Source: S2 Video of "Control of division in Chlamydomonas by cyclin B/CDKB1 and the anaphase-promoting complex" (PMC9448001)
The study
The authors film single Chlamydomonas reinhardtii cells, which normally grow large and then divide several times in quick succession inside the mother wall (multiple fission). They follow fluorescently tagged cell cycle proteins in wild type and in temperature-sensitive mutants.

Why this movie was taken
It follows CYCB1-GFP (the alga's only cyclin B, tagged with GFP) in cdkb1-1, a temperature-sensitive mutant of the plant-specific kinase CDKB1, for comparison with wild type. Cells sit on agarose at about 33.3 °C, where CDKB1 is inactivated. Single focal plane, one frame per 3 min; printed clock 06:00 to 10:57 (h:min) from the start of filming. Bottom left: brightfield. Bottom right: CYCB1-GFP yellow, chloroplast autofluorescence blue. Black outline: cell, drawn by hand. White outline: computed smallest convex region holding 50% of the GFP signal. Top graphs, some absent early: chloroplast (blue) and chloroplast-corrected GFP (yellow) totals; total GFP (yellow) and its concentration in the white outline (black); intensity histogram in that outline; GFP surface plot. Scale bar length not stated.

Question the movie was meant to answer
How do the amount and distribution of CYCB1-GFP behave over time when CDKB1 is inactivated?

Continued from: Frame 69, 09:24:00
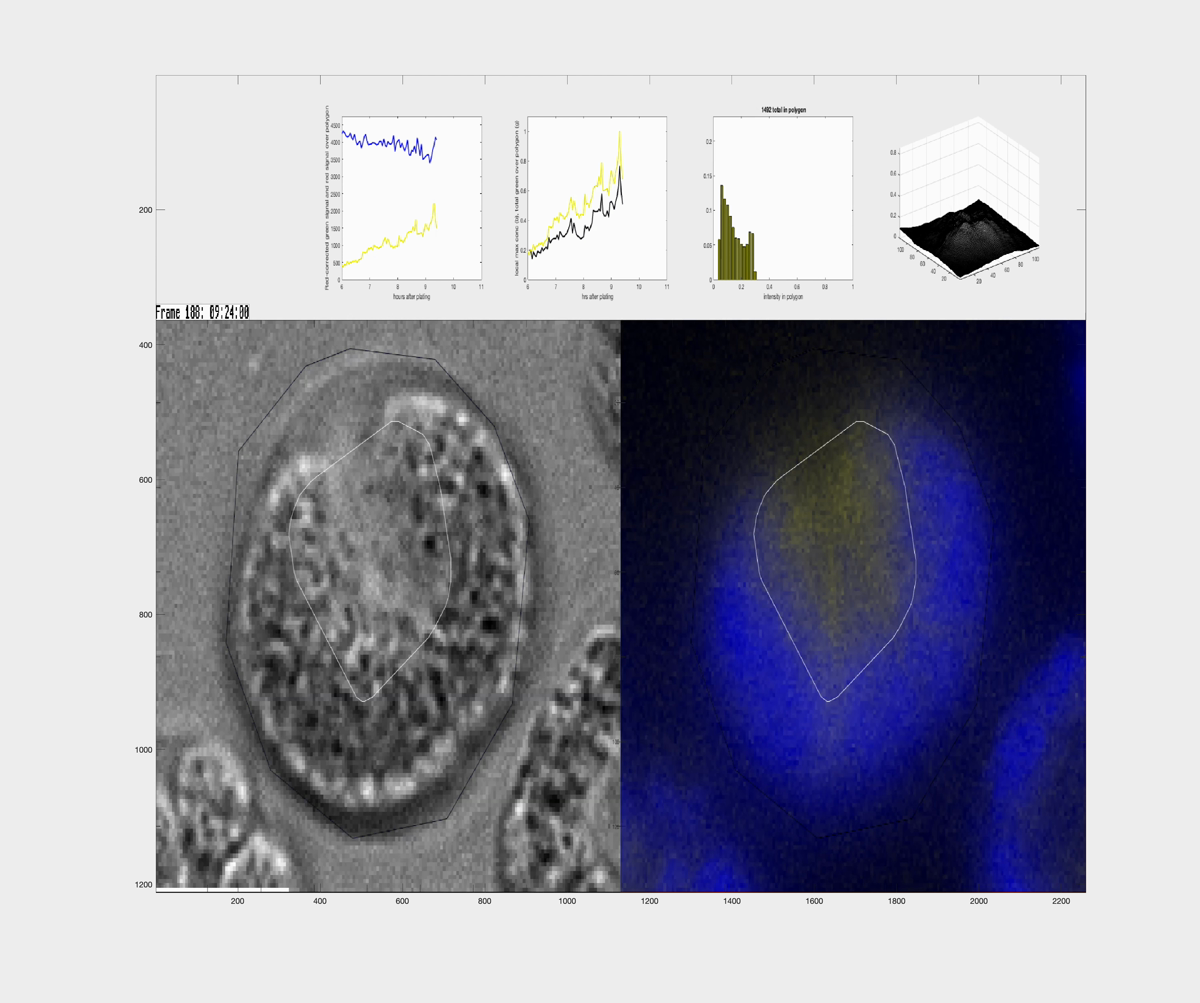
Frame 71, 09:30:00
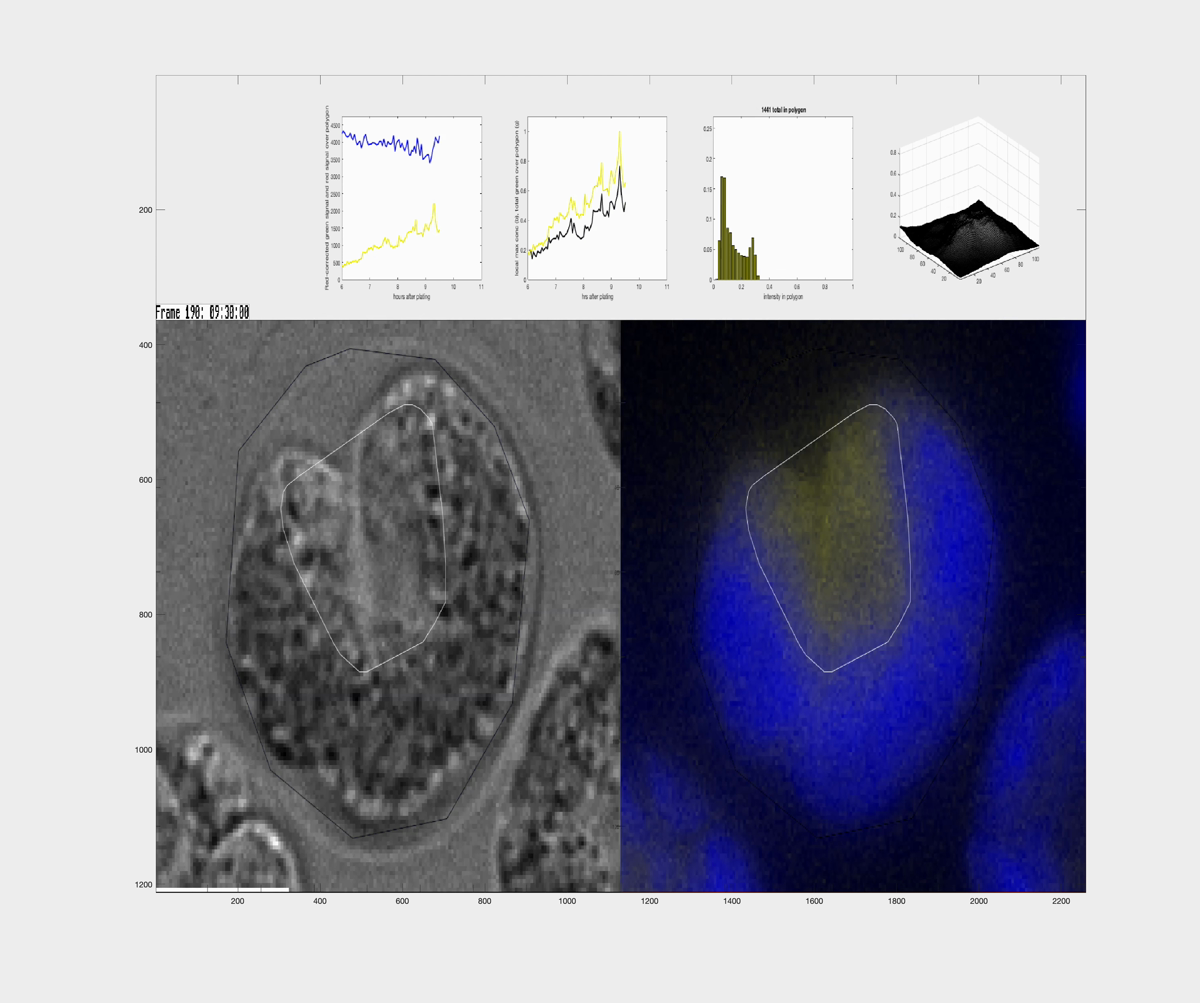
The cell sharpens its anterior notch again without dividing, and it retains its CYCB1. Between 09:27 and 09:30 the shallow slope between the lobes becomes a narrow cleft beside the taller lobe. A pale seam continues from it through the clear cytoplasm, and the CYCB1 signal has a dark indentation at the same place. The match between the two signals supports a real infolding, though shifting focus probably makes its appearance abrupt. The chloroplast remains continuous at the base and the faint basal streak fades, which weakens my suggestion that it marked a cleavage plane. A slight basal dent appears, but similar dents have relaxed before.

CYCB1 levels nearly hold, with total around 0.65 and concentration near 0.5, so the fall before 09:24 has not continued as rapid destruction by the anaphase-promoting complex. The cyclin still forms one connected wedge bordering the seam, without two nuclear pools. Furrowing therefore probably still runs without completed mitosis, as expected when CDKB1 is inactive.

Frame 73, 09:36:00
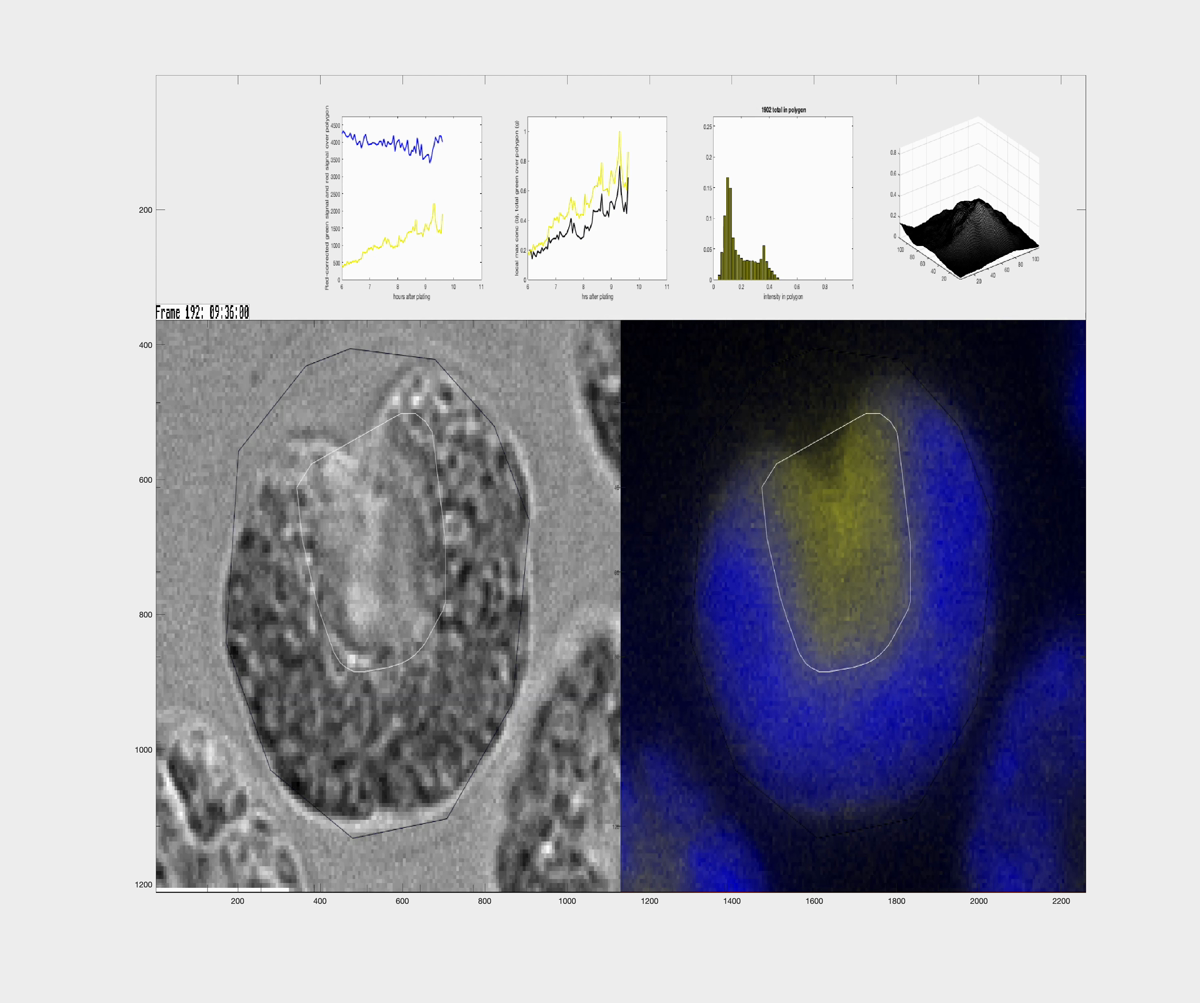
The cell comes closest to cleaving from both ends, then relaxes. At 09:33 the anterior cleft and its midline seam are sharp, and the basal dent deepens to a small break in the rim, with a matching indentation in the chloroplast. The two lie roughly in one plane, as a cleavage plane would, but the chloroplast between them stays continuous. By 09:36 the basal dent has gone and the seam gives way to a broad pale zone. Because dent and indentation appear in both signals, a real surface deformation is likely, though the focal plane changes between these frames.

The cell still holds its large CYCB1 pool, so the decline before 09:24 was probably mostly a change in the sampled plane rather than destruction by the anaphase-promoting complex. Total CYCB1-GFP dips slightly at 09:33, then jumps to about 0.87 by 09:36, and its concentration goes from roughly 0.45 to 0.69. New synthesis is unlikely to add that much in 3 min, so refocusing on the cyclin-rich cytoplasm probably explains much of the jump.

CYCB1 forms one connected pool, brightest just below the anterior notch, whose dark indentation still cuts into it. No second nuclear pool appears, so nuclear division has not visibly progressed.

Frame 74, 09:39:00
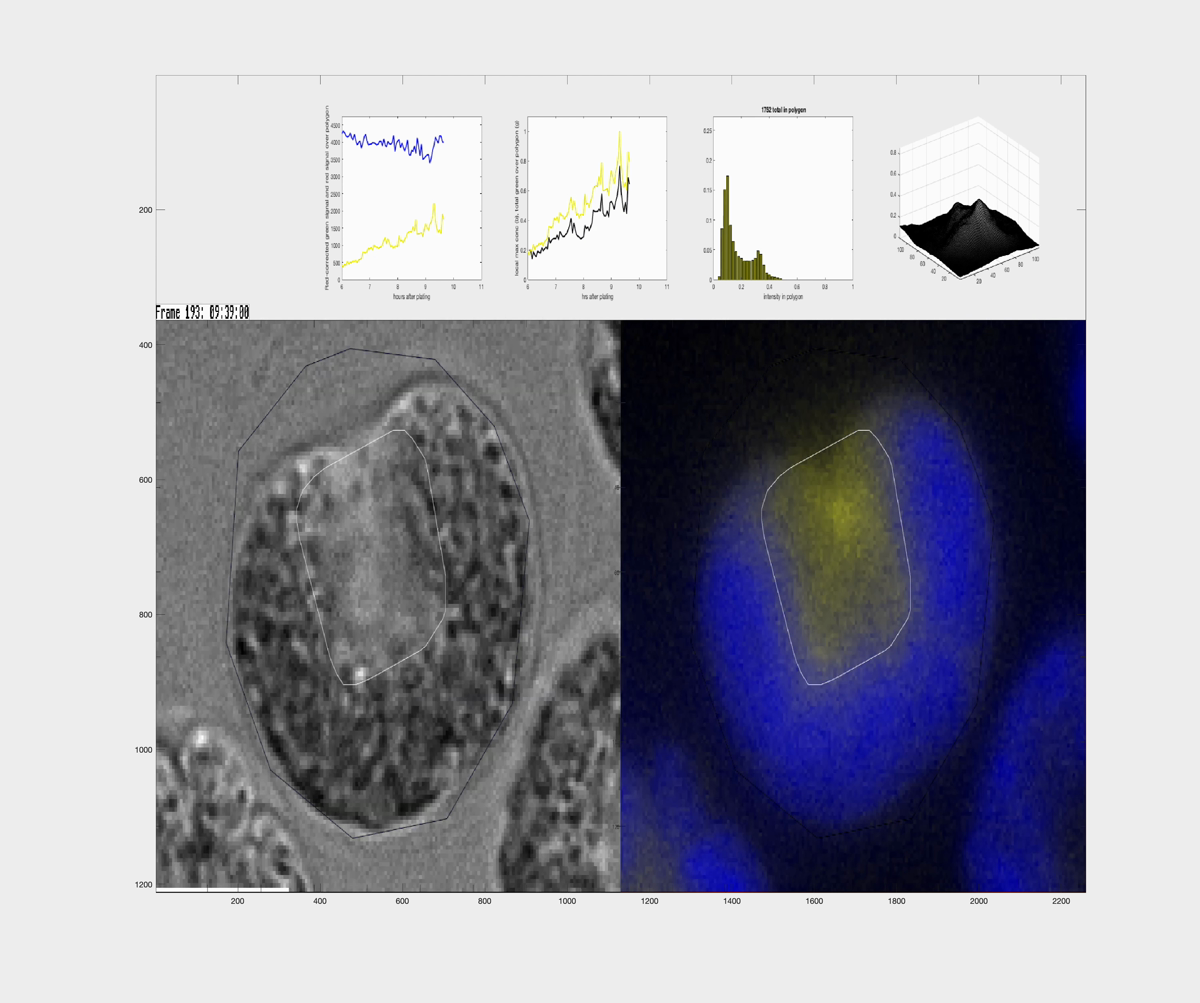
The cell holds most of its CYCB1 for another 3 min and stays undivided, with nothing resembling the rapid destruction of mitotic exit. Total CYCB1-GFP eases from about 0.86 to 0.79 and its concentration from 0.69 to 0.65, both still far above 09:33, so the 09:36 rebound was not a single-frame spike. A block before the anaphase-promoting complex turns on CYCB1 still fits.

CYCB1 remains one connected pool, with a more compact maximum just beneath the anterior surface and a weaker extension toward the base. A single nucleus could hold that maximum, or it could sit beside the nucleus near the basal bodies. The surface plot gains a shoulder beside its main peak, but the cell shows no second nuclear-sized pool, so I would not read it as nuclear division.

The anterior notch softens into a smooth slope beside the taller lobe, and the dark indentation in the CYCB1 signal has nearly gone, which weakens my reading of it as a stable infolding. The focal plane has clearly moved, so the furrow may have relaxed or merely left view. The chloroplast stays continuous around the base.

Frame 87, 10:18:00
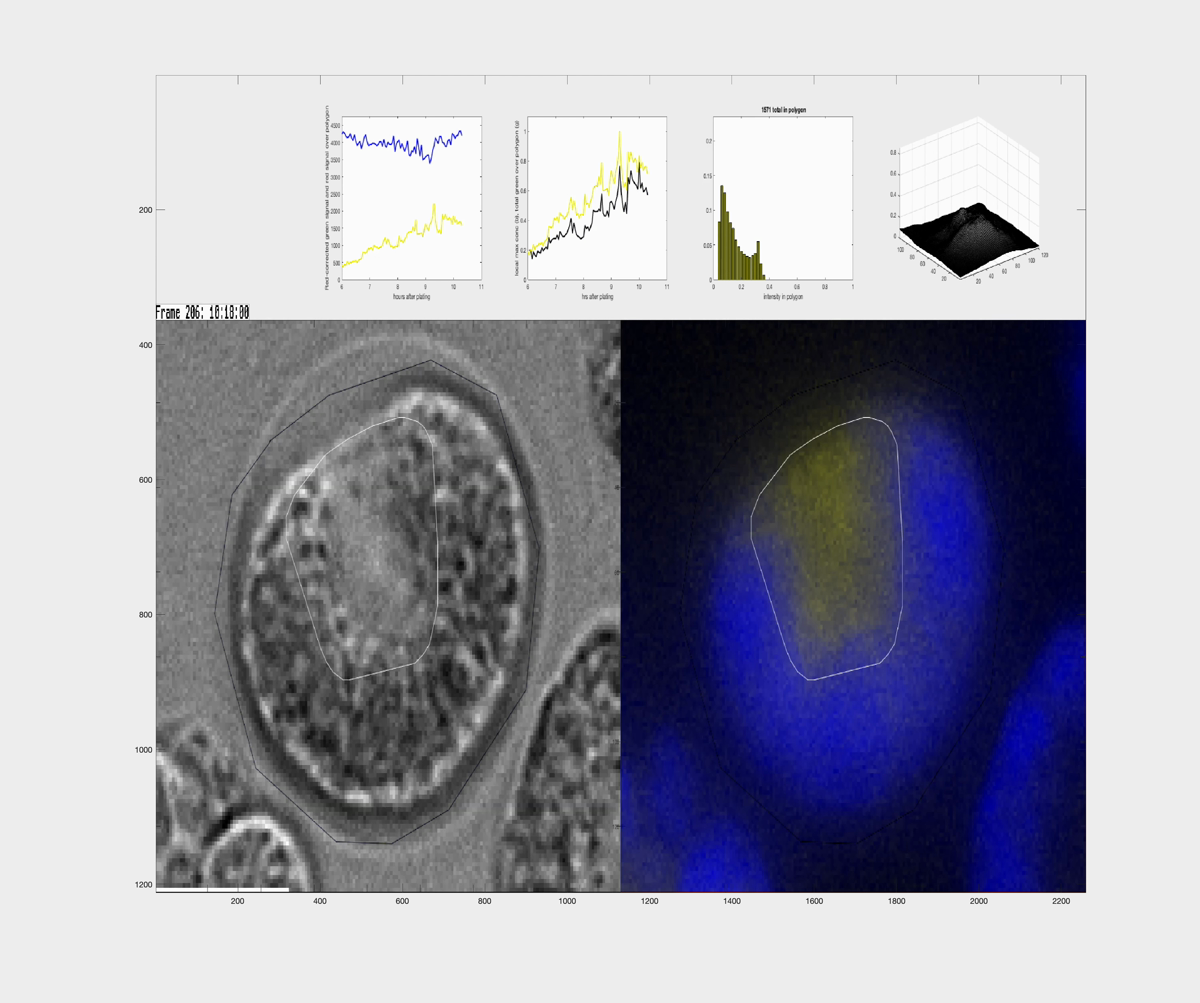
The cell concentrates part of its CYCB1 into a compact focus and then disperses it, still undivided and without the collapse expected at mitotic exit. From 09:42 to 09:48 a bright focus stands out beneath the anterior surface, with a second, weaker spot close by toward the anterior end. The pair persists while brightfield focus changes markedly between 09:42 and 09:45, so it is probably real. It sits at the anterior side of the clear zone, where basal bodies or spindle poles would be expected, but no marker identifies it, and two small spots are not two nuclei. From 09:51 CYCB1 spreads again through a broad wedge; the focus may have dissolved or left the plane.

Accumulation seems to pause. Total CYCB1-GFP fluctuates between about 0.85 and 0.7, ending near 0.71, and concentration spikes to nearly 0.8 around 10:00 and ends near 0.58. Synthesis and slow turnover may now be nearly balanced, but chloroplast autofluorescence rises, so the plane may simply sample less cyclin-rich cytoplasm. Partial destruction by the anaphase-promoting complex is possible, though most of the pool remains.

The anterior step persists through 10:12 without becoming a cleft, then softens into a slope beneath the arc of the probable mother wall. The chloroplast still spans the base, so cleavage makes no visible headway.

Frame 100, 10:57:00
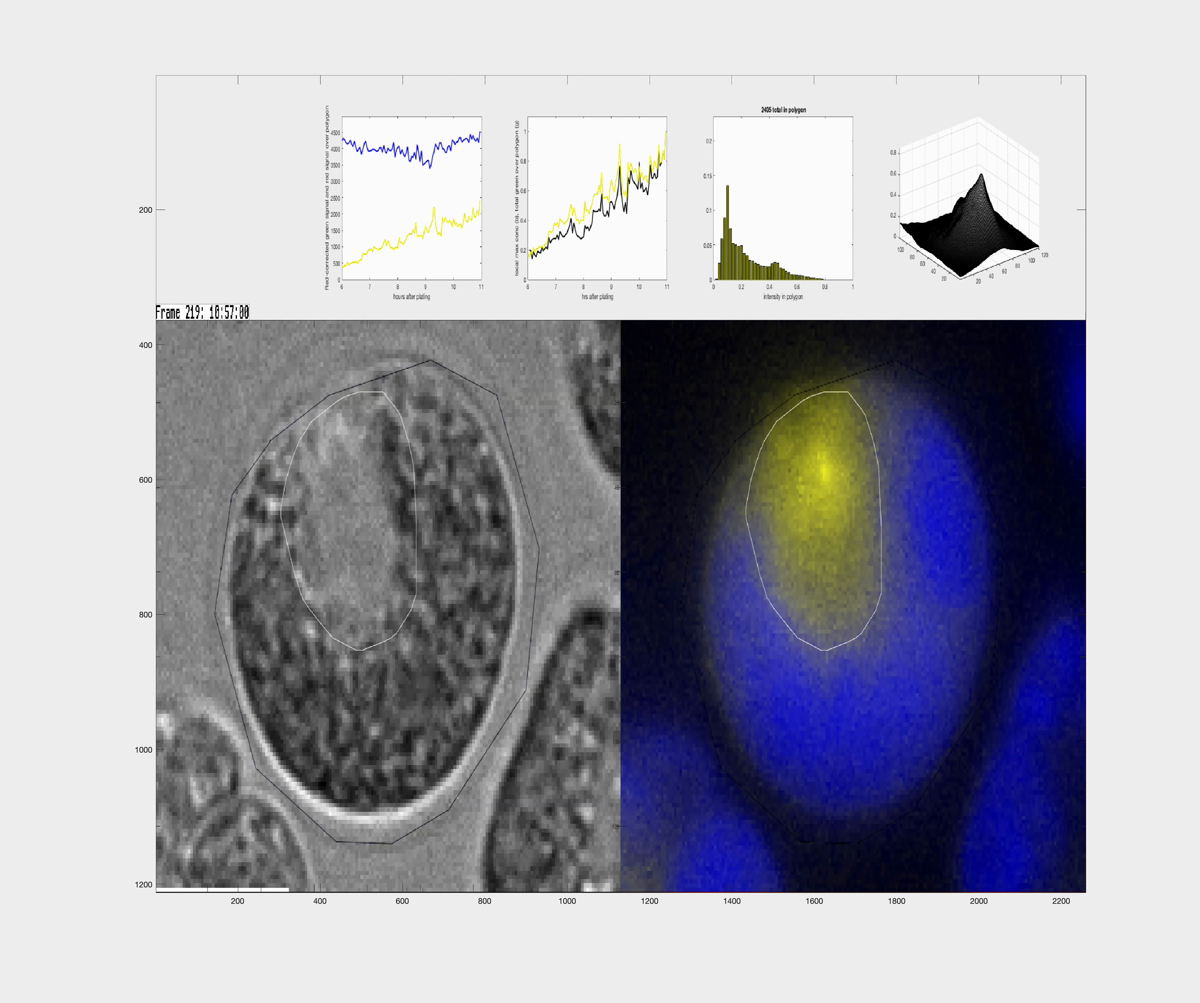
The cell again gathers CYCB1 at a small anterior focus and ends the movie undivided. The focus is clear by 10:21, is lost at 10:33, and returns from 10:36 to the end, where it is brightest; a fainter spot lies beside it in some frames. It lies where the compact focus of 09:42–09:48 lay, so it is probably the same structure coming back rather than a new one. It could be near the basal bodies or a spindle pole, perinuclear or nuclear; no marker distinguishes these.

Accumulation resumes, so the plateau I suggested was temporary or only apparent. Corrected CYCB1-GFP climbs from about 1,570 at 10:18 to 1,900–2,200 between 10:42 and 10:54, then jumps to about 2,400 in the last frame, just above its 09:18 high; the total curve has been rescaled to this maximum. Brightfield focus changes in that frame, so the final jump probably overstates the rise.

The anterior step rounds off without a cleft, and the base stays undivided. Over five hours, with CDKB1 inactivated, CYCB1 accumulates severalfold and shows no sustained collapse. Failure to activate its destruction by the anaphase-promoting complex probably explains this, although synthesis and turnover were not measured separately.

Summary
In *Chlamydomonas*, cyclin B (CYCB1) normally rises to drive each mitosis and is destroyed through the anaphase-promoting complex as the cell exits. Here, with CDKB1 inactivated, CYCB1 accumulates with no sustained collapse and the cell does not divide. At 06:00 the cell is undivided and holds little CYCB1-GFP. A furrow begins at the anterior end by 06:33–06:39 and deepens until about 06:54, but it is shallow again by 07:15. Notches return at 07:54, 08:54 and 09:24–09:36. The base dents briefly at 06:48–06:54, 07:18–07:21 and 09:30–09:33, the last opposite a sharp anterior cleft, yet it never visibly divides.

CYCB1 rises in one connected pool in the chloroplast-free cytoplasm, which the notch at times cuts into two arms. A small bright spot recurs within it, from beneath the first notch at about 06:36 to the strong anterior focus at 10:57. The sharp dips (07:36, 08:42, 09:24) coincide with changes of focal plane and are followed by recovery.

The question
Partly answered. The amount is clear: corrected CYCB1-GFP rises unevenly from 415 at 06:00 to 1034 (07:36), 1745 (08:39), 1441 (09:30) and 2405 (10:57), nearly sixfold, although refocusing inflates the last value. Concentration also rises severalfold. In the paper's wild-type movie (S1 Video), the corrected signal rises from about 170 to 774 before the first division, falls to 277 within 3 min as the cell starts to cleave, and repeats this rise and fall at later divisions. Nothing comparable happens here. Brief or partial degradation hidden by focus changes cannot be excluded, and synthesis and turnover were not measured separately.

The distribution is less clear. Wild-type CYCB1 fills a compact oval, probably the nucleus, before division. Here it is a broad wedge with a small spot that comes and goes, partly with focus. Single-plane imaging without a nuclear marker cannot assign either to the nucleus. In other work the replication protein MCM4 stays nuclear for 18 h in *cdkb1-1*, whereas it disperses at metaphase in wild type (PMC8081180), so an arrest before metaphase with one nucleus is plausible. This is one cell.

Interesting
1. The cell starts furrowing while CYCB1 is still rising, whereas the wild-type cell cleaves only after CYCB1 has fallen. Furrow initiation may not require mitotic exit, whereas completion may. I am fairly confident of the early notch, but less so of repeated regression, because focus changes. Z-stacks with membrane and microtubule markers would test this.

2. CYCB1 gathers at a small focus near the furrow's origin: faintly beneath the first notch, clearly at 07:03–07:39, as a pair of spots at 09:42–09:48, and again from 10:21. It could mark the basal bodies, an unseparated spindle pole or part of the nucleus. The focus is probably real, as it survives several focal changes, but its identity is unknown. Co-imaging with centrin, EB1 and nuclear-envelope markers would distinguish these.

3. The clear, chloroplast-free zone looks much larger at 10:57 than at 06:00. It could reflect an enlarged nucleus, perhaps with extra DNA, or chloroplast rearrangement without division. Confidence is low, since rotation or focus could alter its apparent size. A nuclear marker with z-stacks, and DNA staining of cells fixed over time, would test it.

